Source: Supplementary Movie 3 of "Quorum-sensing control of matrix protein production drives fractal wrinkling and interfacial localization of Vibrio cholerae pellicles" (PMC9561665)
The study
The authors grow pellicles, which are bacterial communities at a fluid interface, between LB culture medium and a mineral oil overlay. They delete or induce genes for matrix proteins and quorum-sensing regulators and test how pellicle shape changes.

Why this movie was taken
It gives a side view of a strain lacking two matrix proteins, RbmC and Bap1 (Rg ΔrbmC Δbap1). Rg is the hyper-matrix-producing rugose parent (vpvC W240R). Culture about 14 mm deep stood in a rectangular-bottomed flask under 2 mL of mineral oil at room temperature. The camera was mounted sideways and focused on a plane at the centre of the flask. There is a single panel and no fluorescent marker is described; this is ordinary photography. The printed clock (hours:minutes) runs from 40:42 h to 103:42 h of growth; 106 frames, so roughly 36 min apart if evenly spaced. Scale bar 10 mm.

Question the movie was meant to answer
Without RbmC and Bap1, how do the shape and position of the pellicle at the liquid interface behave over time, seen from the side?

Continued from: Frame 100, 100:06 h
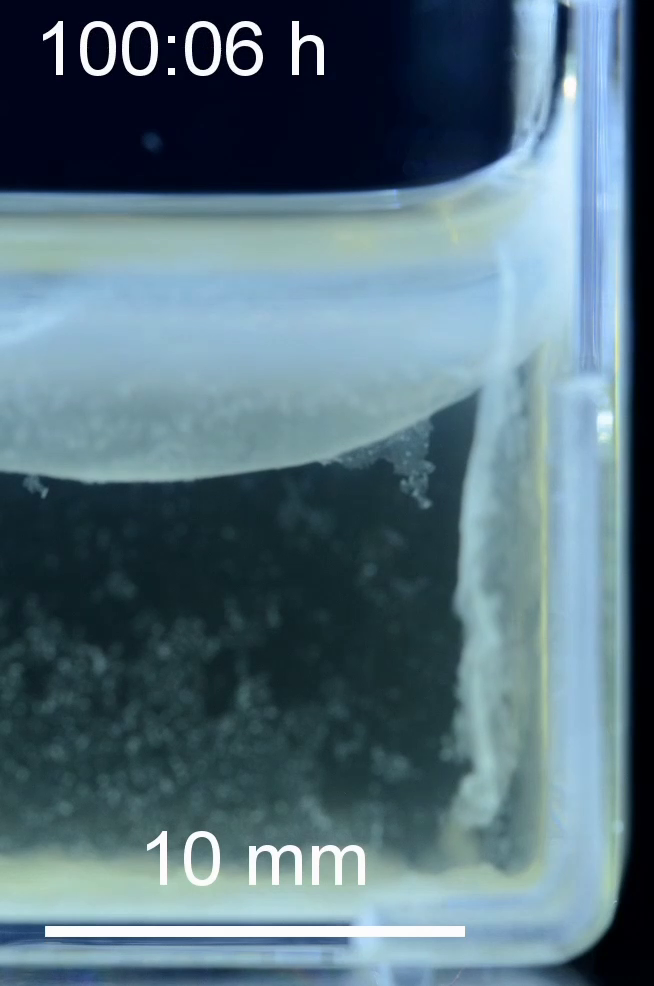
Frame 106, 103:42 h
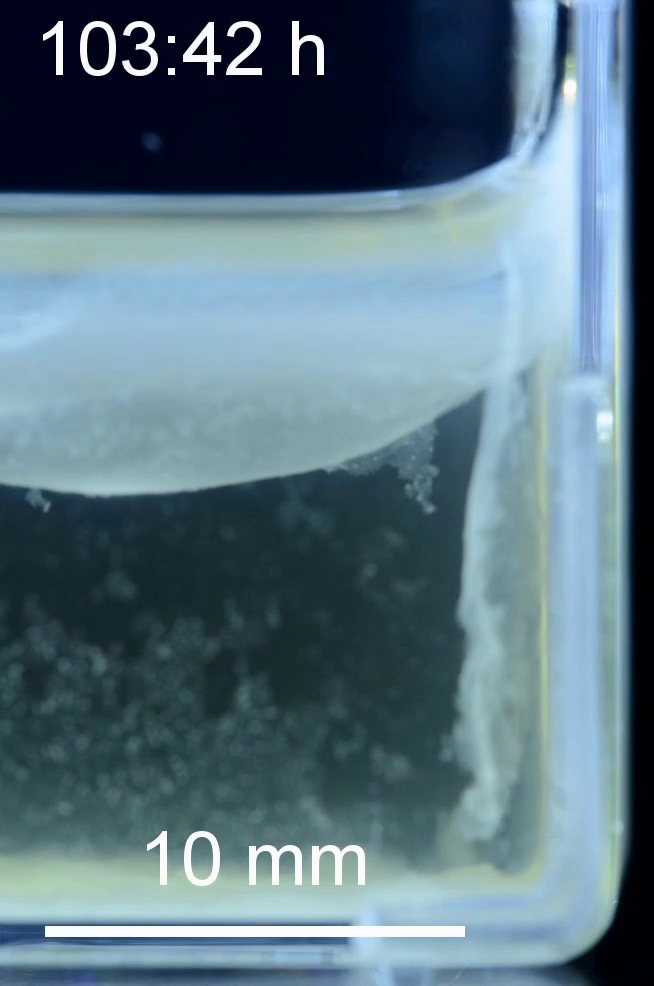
The sagging film keeps sinking beneath the oil, but only as a slow creep. The deepest part descends about 0.3 mm in 3.6 hours in small, even steps, so the slowing seen earlier has not become a full stop. Two tufts sink slightly with it, and the larger shifts a little more toward the wall, as expected if the film carries them. No new sheet falls, and the opaque film still hides whether oil or culture lies directly behind it. Continued growth, viscous matrix creep or redistribution of the oil could each sustain this.

The rope also lowers its tip about 0.3 mm without breaking or leaving the wall, while wall microcolonies stay put.

Over the movie, the ΔrbmC Δbap1 pellicle repeatedly sagged, peeled and partly sank as coherent sheets, while film probably reformed at the oil. Cohesion, probably from VPS and RbmA, thus outlasts interfacial retention, although the sheets do tear and coat is also lost from the wall. That fits an anchoring role for RbmC and Bap1, but needs comparison with the parent strain.

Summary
Vibrio cholerae lacking RbmC and Bap1 still builds matrix-bound communities at the oil–culture boundary, on the flask wall and on the floor. A smooth film covers the oil boundary at most thinly at 40:42 h, then biofilm repeatedly comes loose. A strand hangs down at 57:30 h; from 59:18 to 65:54 h the film sags as a pleated curtain, most of which by 66:30 h has gone while a mound appears on the floor beneath. A remaining sheet peels from the oil between 70:42 and 73:42 h and hangs. Microcolonies strip from the wall from 74:18 h; then the sheet tears loose at 77:18–77:54 h and drapes down the side wall. Another layer peels into a rope, which accelerates until 85:42 h and then only creeps. By 92:54 h the oil boundary has turned evenly pale, probably with regrown film, which bulges from one place at 93:30 h and sags about 2 mm by 103:42 h. Cells evidently still cohere, probably through VPS and RbmA, whereas retention at the interface fails. Growth and weight probably load the film, but neither was measured.

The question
Without RbmC and Bap1, the pellicle does not keep a stable shape or position. It sags into folds (65:54 h), drops (66:30 h), hangs and tears (74:54–77:54 h), and peels into a rope (81:30–85:42 h), while film probably reforms and sags again (103:42 h). The movie answers the descriptive question clearly for this flask, apart from the fall itself, which happens between frames, and the late sagging, where an opaque film hides whether the oil moves too. It answers the cause only partly: weak interfacial adhesion fits, but there is no parent strain or single mutant here, and growth, weight and fluid currents are not separated. The paper's companion top-view movies help: the same double mutant tears and gathers to one side within half an hour at 36:25–36:55 h, whereas the ΔrbmA film, which keeps RbmC and Bap1, wrinkles but still spans the interface at 123:55 h. In other work, a smooth-strain pellicle lacking both proteins was shaken off glass and sank (PMC3161981).

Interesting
1. The film-covered surface sags late, from 93:30 h, starting locally and then slowing, with any gap hidden behind opaque film. The film may have parted from the oil and be creeping under load, or the oil may redistribute with it. I am confident of the sag, unsure whether the oil follows; nothing in view rises to compensate, which favours the film alone. Dyed oil or a light sheet through the flask would show what lies behind the film; interfacial rheology and a cell-free oil control would help.

2. Peeling accelerates to 85:42 h, then stalls near the side wall. Biofilm there may adhere more strongly, or the rope's changing geometry may reduce the peeling force. The stall is clear; the mechanism is a guess. Peel-force measurements at wall and interface, or flasks with altered wall chemistry, could test it.

3. Wall microcolonies brighten in place without RbmC and Bap1, yet holes open in their coat at 74:18 h and reach the floor by 76:42 h, before the hanging sheet tears; more coat vanishes as the rope swings past at 85:42 h. Some attachment may use VPS or other adhesins, too weak to hold a thickening, connected layer. I am confident of the loss and its order, less of its cause. Close-up imaging with matrix labels, and washing assays with further deletions, would test this.

